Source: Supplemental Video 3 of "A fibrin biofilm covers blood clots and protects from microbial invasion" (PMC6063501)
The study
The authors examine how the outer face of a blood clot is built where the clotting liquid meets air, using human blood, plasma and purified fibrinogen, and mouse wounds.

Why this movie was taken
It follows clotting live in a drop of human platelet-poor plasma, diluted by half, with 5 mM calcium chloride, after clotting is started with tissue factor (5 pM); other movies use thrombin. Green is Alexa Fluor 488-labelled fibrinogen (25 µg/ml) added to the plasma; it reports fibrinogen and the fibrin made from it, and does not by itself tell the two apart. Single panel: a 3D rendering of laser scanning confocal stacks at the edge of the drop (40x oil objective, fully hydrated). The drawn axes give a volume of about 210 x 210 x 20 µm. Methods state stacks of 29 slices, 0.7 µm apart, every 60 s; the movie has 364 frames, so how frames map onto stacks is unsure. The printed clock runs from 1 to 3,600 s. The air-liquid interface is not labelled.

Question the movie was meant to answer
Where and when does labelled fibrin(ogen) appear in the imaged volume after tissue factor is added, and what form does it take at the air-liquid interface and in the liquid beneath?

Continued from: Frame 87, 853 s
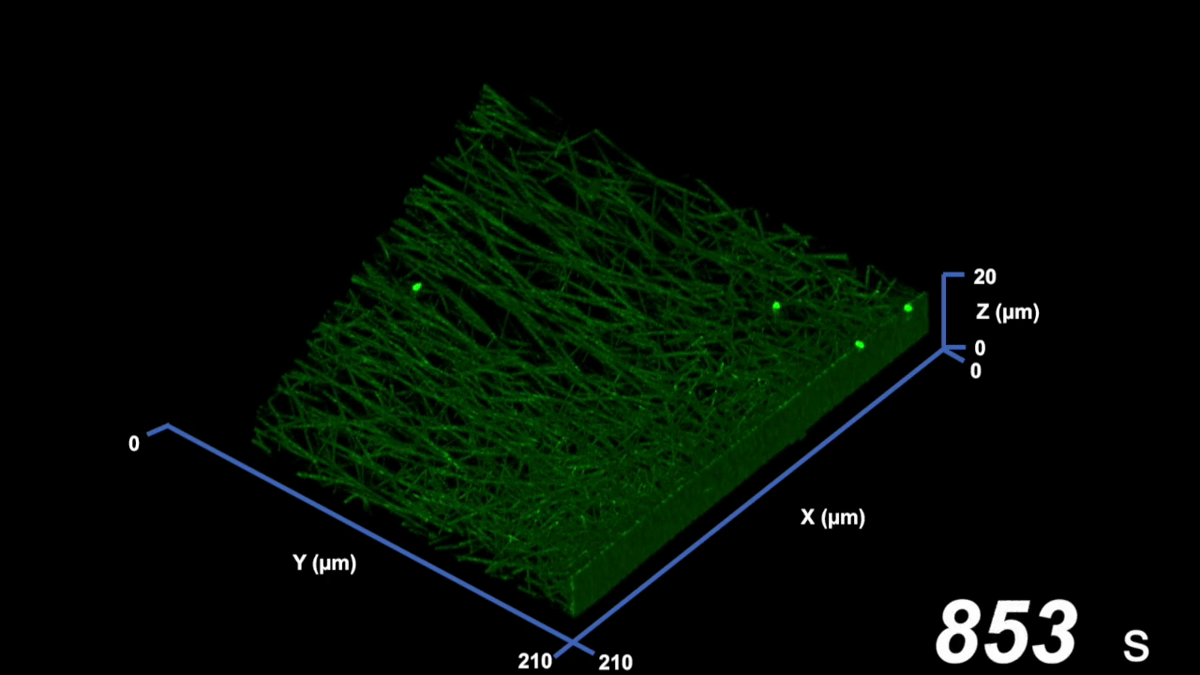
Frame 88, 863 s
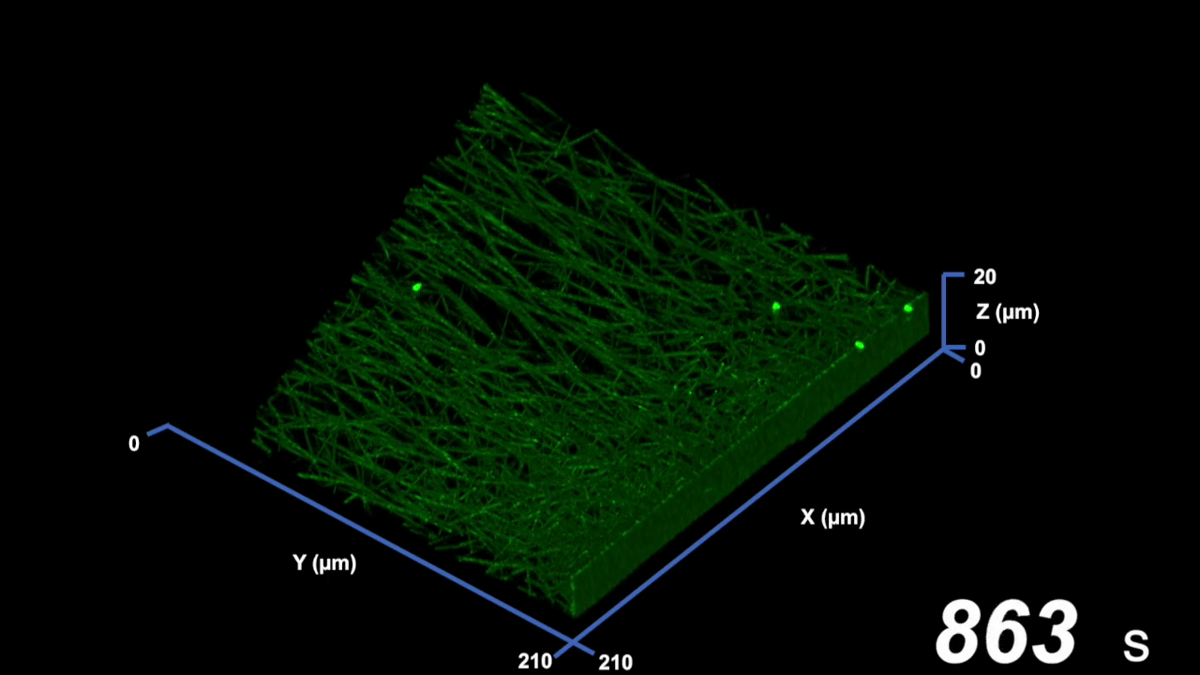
The fibrin clot is approaching a plateau in visible assembly, as the new scan at 863 s adds only a slight gain to the same scaffold. The long inner bundles keep their paths and crossings and look marginally brighter, and a few fibre pieces at the innermost corner are more continuous. Monomer is probably still adding to existing fibres at a low rate. Slight sinking of the gel, bringing more of those corner fibres into the imaged depth, would look similar, so not all of this gain need be growth.

The elongated pores between bundles stay open with the same outlines, and all four trapped particles hold their spacing within a barely detectable shift. This fresh scan, unlike the redisplayed ones, is real evidence that the network is set on this timescale. The edge sheet remains continuous, with little or no further brightening, so neither sheet nor bulk is visibly changing form. A plateau could reflect falling fibrinogen or thrombin inhibition by plasma antithrombin, which this label cannot distinguish.

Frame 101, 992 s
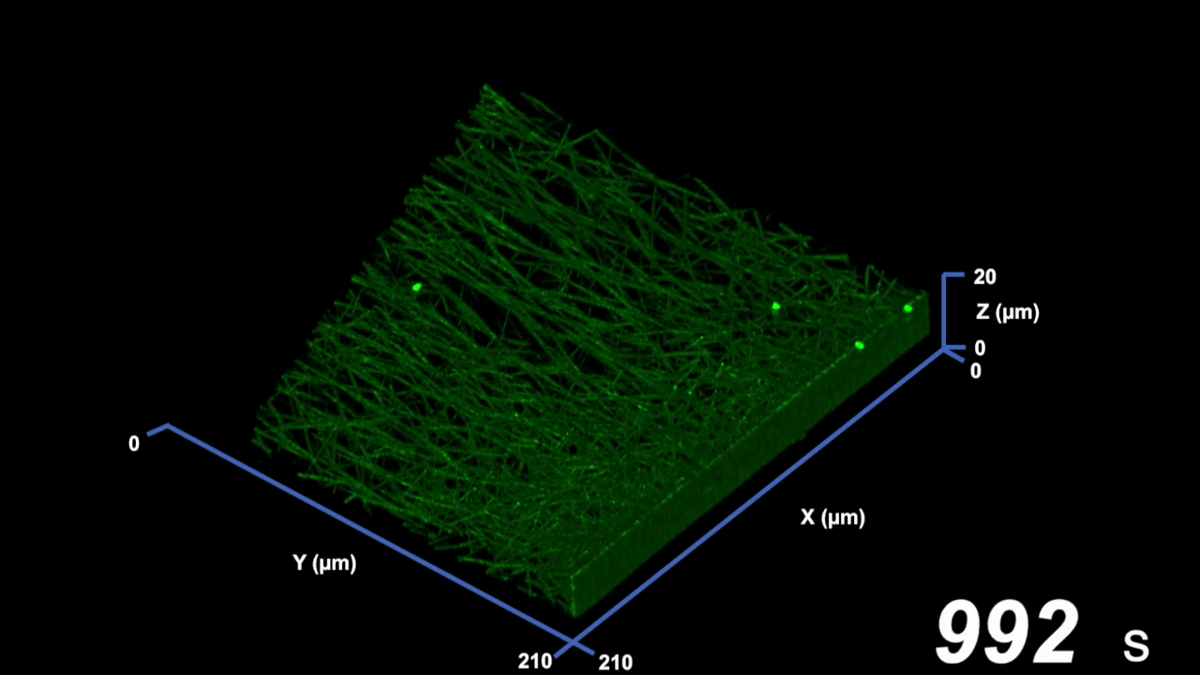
The fibrin clot has reached, or nearly reached, its plateau in visible assembly. From 863 to 992 s the long inner bundles, the pores between them and the crossing mesh near the edge keep the same layout, with at most a very slight gain in fibre brightness. This interval is longer than the usual 70 to 80 s between new scans, so at least one fresh scan should fall within it. The stability is therefore probably real, not just one stack redisplayed.

All four trapped particles hold their places, so the outward creep seen earlier near the sheet has almost stopped, as expected of a set gel and a drop edge that no longer advances. The network also shows no sign of shrinking or thinning. Few platelets are present to contract it, and no lysis activator is listed among the additions. Factor XIIIa may still be crosslinking fibres unseen.

The edge sheet persists as a continuous layer without visibly turning into fibres, so its distinct form outlasts the main phase of bulk assembly.

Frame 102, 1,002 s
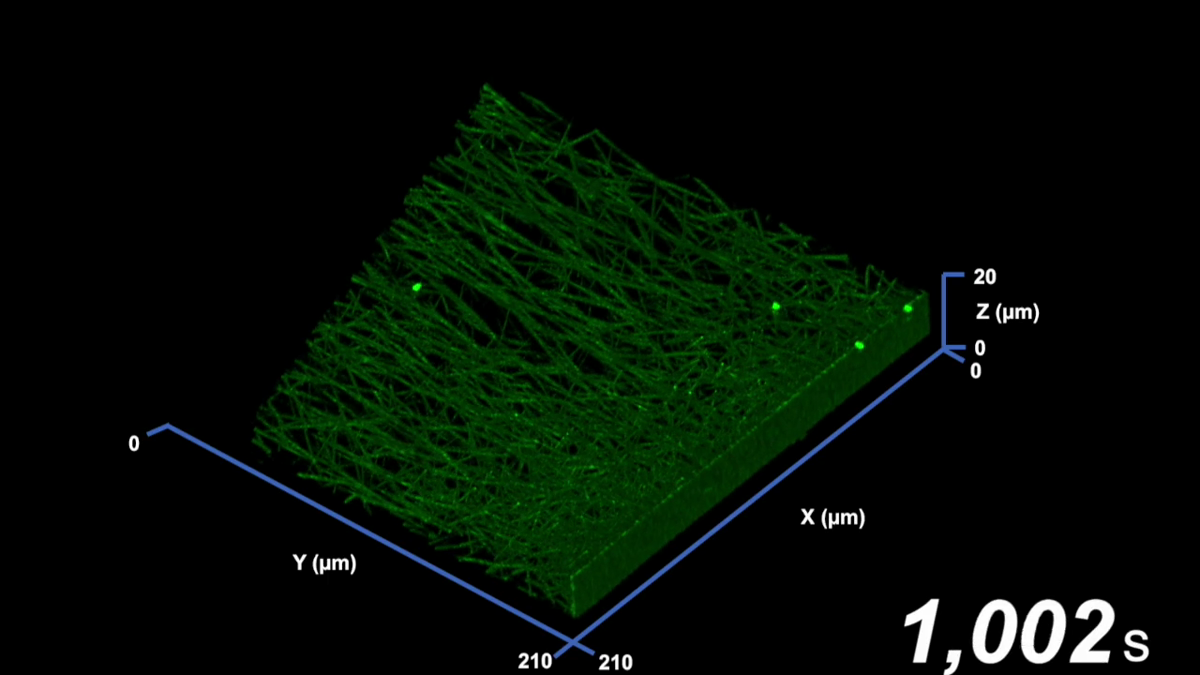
The fibrin clot shows no visible change in the 10 s from 992 to 1,002 s: the aligned inner bundles, the pores between them, the crossing mesh beside the edge, the continuous sheet with its dotted rim and all four trapped particles match in position and brightness. New scans have come roughly every 70 to 80 s, so both moments probably come from one stack, and this match neither strengthens nor weakens the case for a plateau. That case still rests on the small differences between the earlier fresh scans.

Underneath, any thrombin that has escaped antithrombin may still be adding a little monomer to existing fibres, and factor XIIIa is probably still crosslinking them, which would stiffen the gel without altering this label. A later fresh scan can test whether the sheet and the fibrous bulk keep their separate forms as the clot ages.

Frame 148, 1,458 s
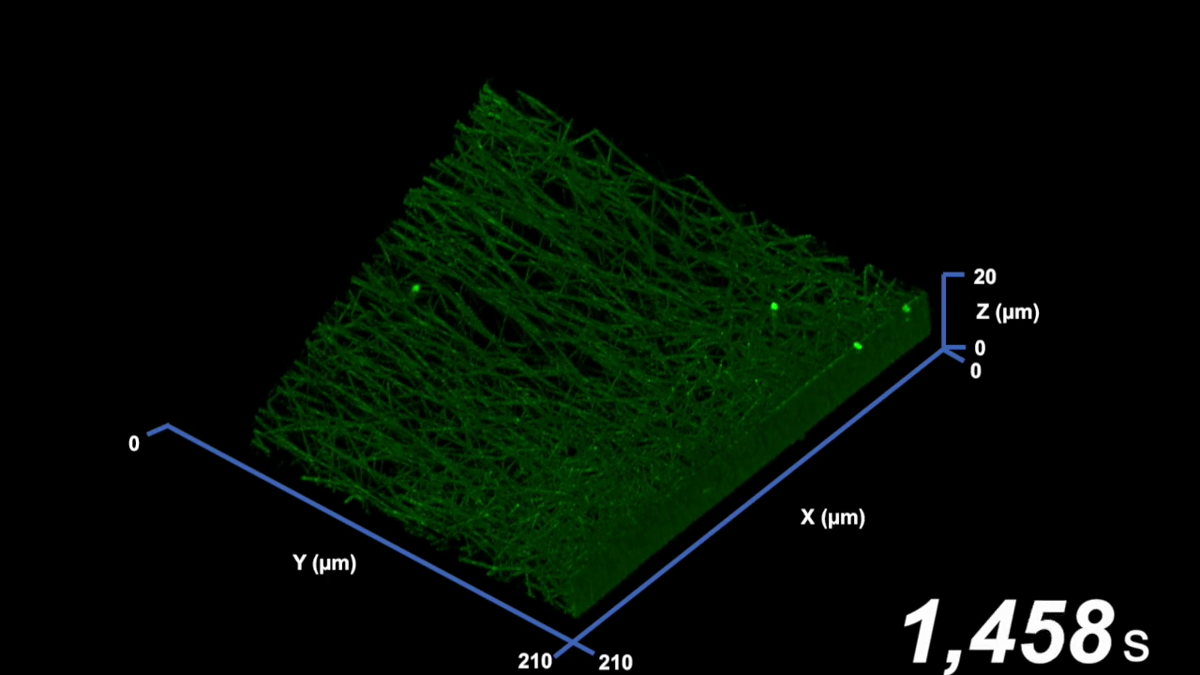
The fibrin clot keeps its architecture over these 456 s, which contain six fresh scans, but its labelled signal does not simply stay level. It peaks at about 1,080 s and then falls by about 6% overall and 10 to 13% among the inner bundles, while bundles, pores and crossing mesh keep their layout. Fibres at the innermost corner look slightly fuller, so this is probably not general loss of fibrin; a slight change in sampled depth or some bleaching could cause it.

The edge sheet dims less than the inner bundles, but its dotted rim fades from about 1,230 s, starting at the near end, and its face becomes smoother. The rim also moves inward by about 1 µm while the base of the sheet stays fixed, as if its upper part were starting to lean toward the drop. The particle at the far corner dims from about 1,160 s and the inner one from about 1,380 s. Slow settling of the set gel, perhaps as the drop loses water, could explain both the lean and the changes in depth; in evaporating drops with a pinned edge the contact angle falls in the same way [PMC9682619].

The sheet stays continuous, with no sign of lysis.

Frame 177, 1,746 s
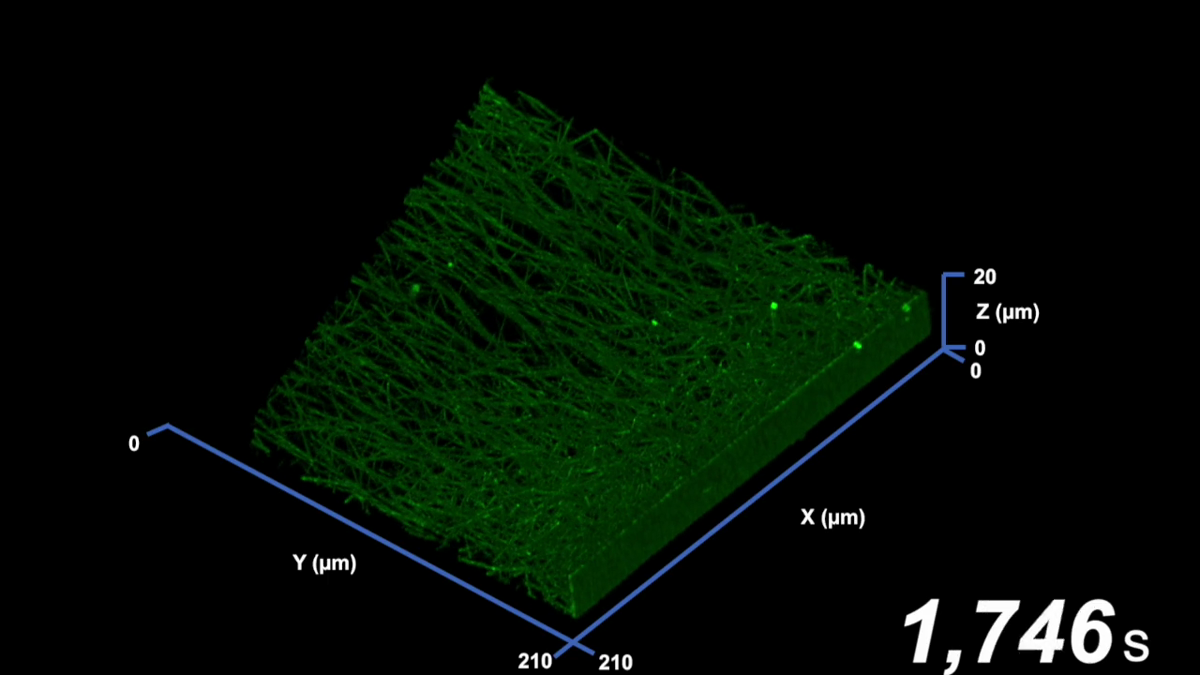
The set fibrin gel keeps its layout for another 288 s, but probably still shifts slightly through the imaged depth. The long bundles, the pores between them and the crossing mesh hold their courses, with no sign of lysis. The mesh beside the sheet brightens by roughly a tenth while the inner bundles dim further, so sampling or packing now changes differently with distance from the edge. Two small bright particles emerge among the inner fibres between about 1,528 and 1,607 s and then strengthen in place, while the older inner particle dims and the one at the far corner weakens further. Particles entering as others fade fits a gel moving in depth better than bleaching alone, although loose aggregates could also have drifted through the pores and been caught.

The edge sheet stays continuous and smooth-faced, and its dotted rim returns by 1,607 s, now reaching the near end, so the earlier fading was not lasting loss of fibrin. The rim also lies slightly farther inward over the fixed base, in keeping with a slow inward lean of the upper sheet. Sheet and fibrous bulk remain distinct. Factor XIIIa crosslinking may continue unseen.

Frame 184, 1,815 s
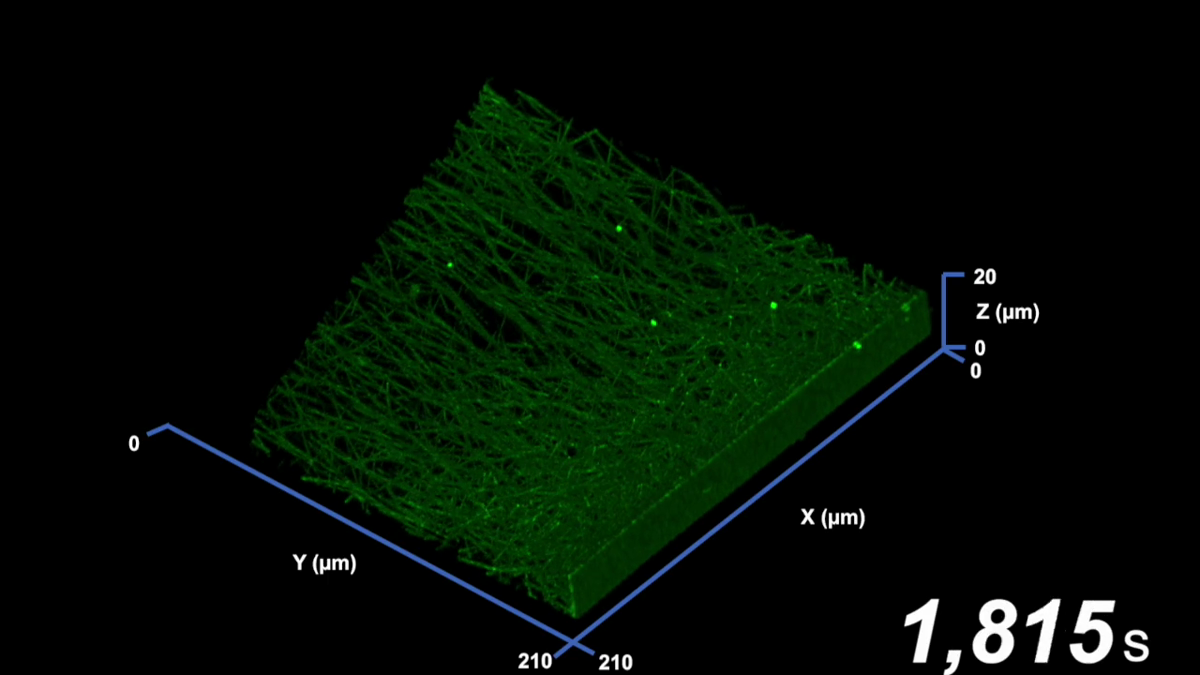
The set fibrin gel keeps its architecture while probably still creeping through the imaged depth. In the one fresh scan, at 1,755 s, a third small bright particle appears among the long inner bundles, the two recent arrivals brighten, and the older inner particle fades almost to nothing. The far-corner particle also dims. The fibres around them keep their courses and pores, and any sideways movement over this single scan is too small to see. Particles strengthening over successive scans as older ones fade fits gradual movement in depth, although a small aggregate drifting through the pores and sticking to a fibre would also explain the sudden newcomer.

The edge sheet stays continuous, smooth-faced and distinct from the fibrous bulk, and its dotted rim persists. Nothing changes from 1,755 to 1,815 s, probably one redisplayed stack. Labelled signal is only about 2% higher, so there is no clear further fibre growth or lysis; any factor XIIIa crosslinking would be invisible with this label.

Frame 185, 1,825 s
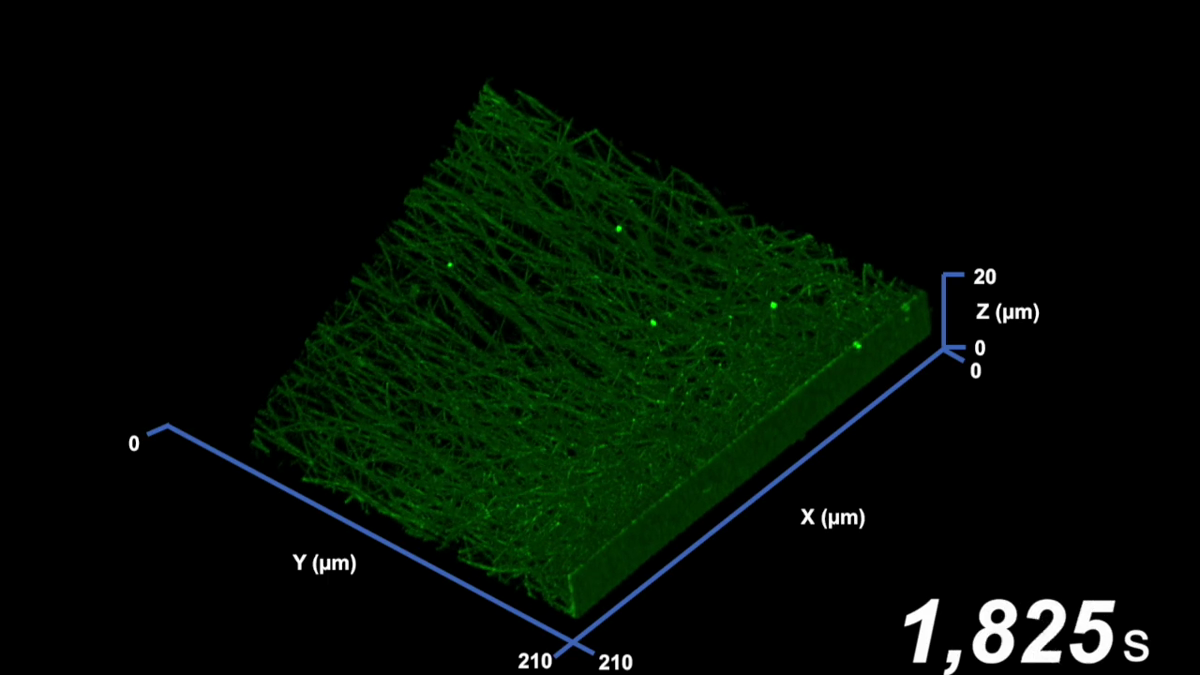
The set fibrin gel keeps its layout in a fresh scan at 1,825 s. The aligned inner bundles, the pores between them and the crossing mesh beside the edge keep their courses, with slight differences in fine texture and about 3% more labelled signal, most likely from a small change in the depth sampled or slow further fibrin addition. The three recently arrived particles, the older ones near the sheet and the faint remnant of the inner particle all stay in place at about the same brightness. The newest particle has therefore kept its place through one full interval between scans, so it is held by the network rather than drifting through it, and any creep of the gel over the past minute is too small to move it visibly.

The edge sheet remains continuous, with its dotted rim, unchanged in brightness and distinct from the fibrous bulk. Factor XIIIa may still be crosslinking fibrin, but there is no sign of lysis.

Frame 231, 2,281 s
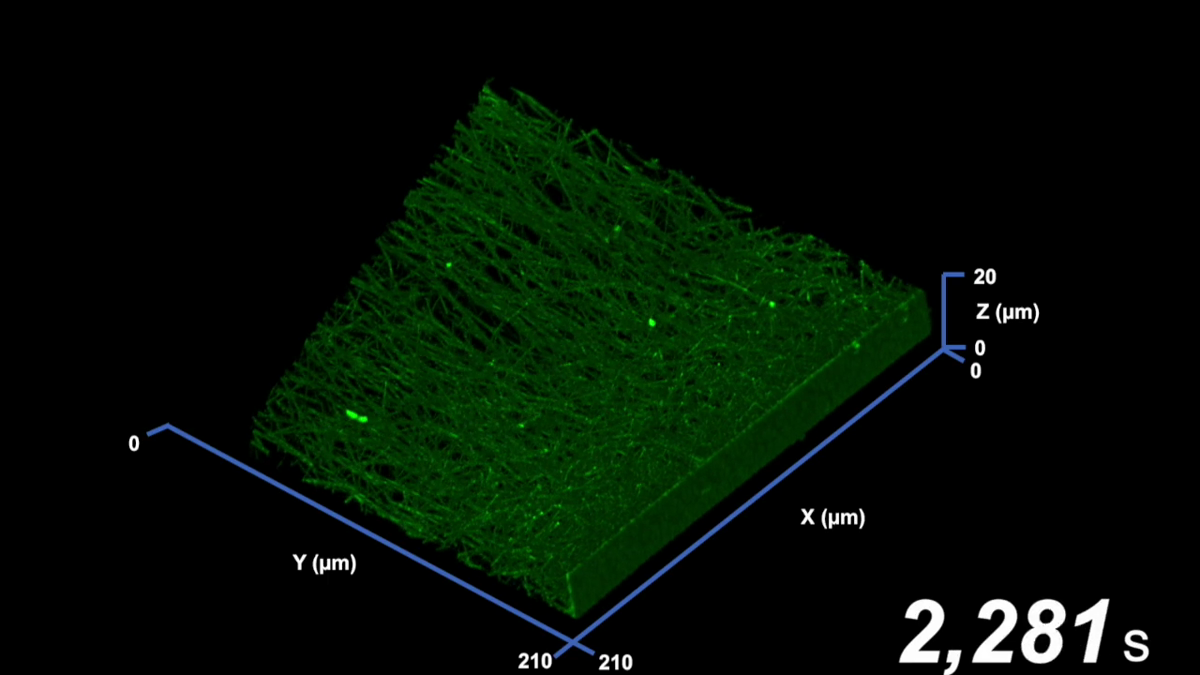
The set fibrin gel is probably still moving slowly through the imaged depth, carrying its trapped particles with it. Among the inner fibres toward the near side, a pair of elongated particles is faint by about 2,053 s, then brightens in place through 2,202 s. Meanwhile the newest of the earlier arrivals fades sharply after 2,202 s, and the particle on the sheet dims. This gradual brightening without sideways travel fits entry into the scanned volume better than aggregates drifting through pores.

The mesh also looks fuller and some elongated gaps less open: labelled signal in the volume rises by about 11% while the sheet keeps the same brightness, so this is not a change of display. Fibres packed closer as the gel loses water, other fibres entering the sampled depth or slow fibrin addition could all cause it, so the pores I called lasting may be neither fixed nor fully sampled.

Near the sheet the older particles have drifted inward by about 2 µm since the plateau began, and the upper rim of the sheet follows while its base stays put. A gel sagging or shrinking toward the drop as water is lost would do this; focus drift alone would not. The sheet stays continuous and distinct from the fibres, with no sign of lysis.

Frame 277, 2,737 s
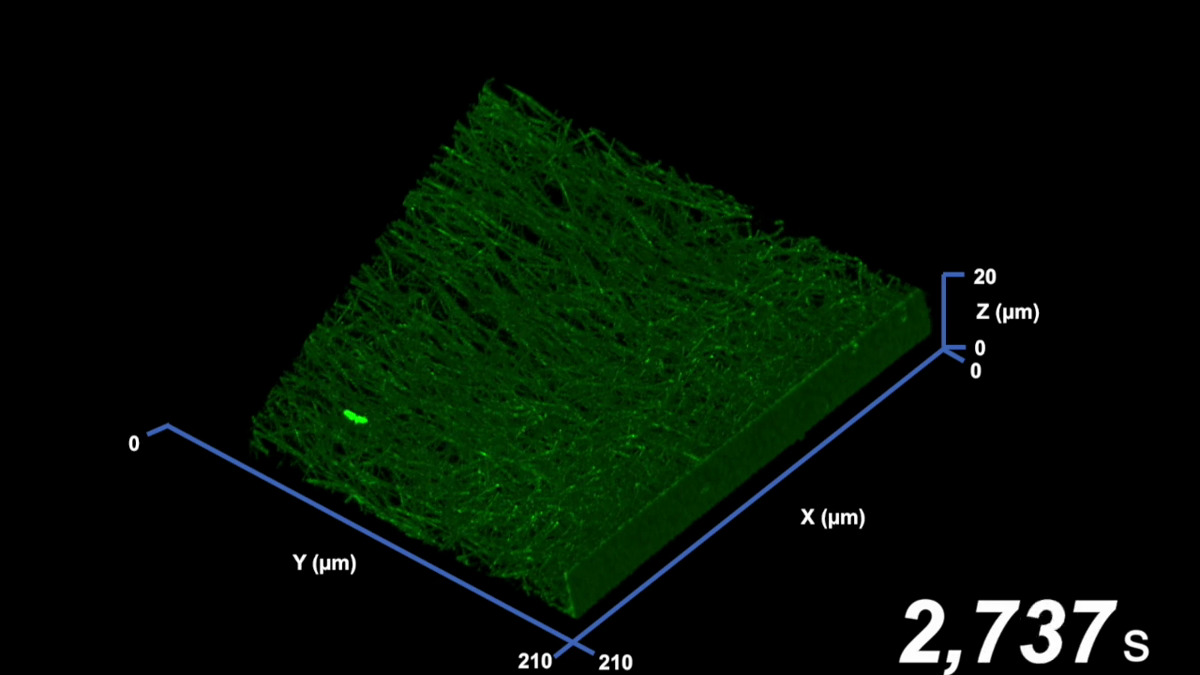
The set fibrin gel probably keeps creeping through the imaged depth, and most of its trapped particles now leave view. Among the inner fibres and near the sheet, four fade in place one after another: the faintest is lost by about 2,420 s, two more are clearly dimmer by about 2,500 s and faint by 2,650 s, and the brightest dwindles from about 2,570 s, is still visible at 2,650 s and is nearly gone by 2,720 s. The elongated pair stays bright and now looks like one body. Bleaching alone should dim them all, and fibrinolysis should thin the mesh, yet the fibres remain bright, with labelled signal in the volume levelling off after its earlier rise. Slow movement of the gel in depth fits better, though its direction is unresolved.

The broad alignment of bundles persists, but some fibre ends and pore outlines differ, as expected if a neighbouring depth is being sampled. This again limits what can be said about lasting pores. The edge sheet remains continuous over its fixed base, with a dimmer attached particle, while its upper rim and the particle beside it edge farther inward by a micrometre or less. The film shows no breakdown.

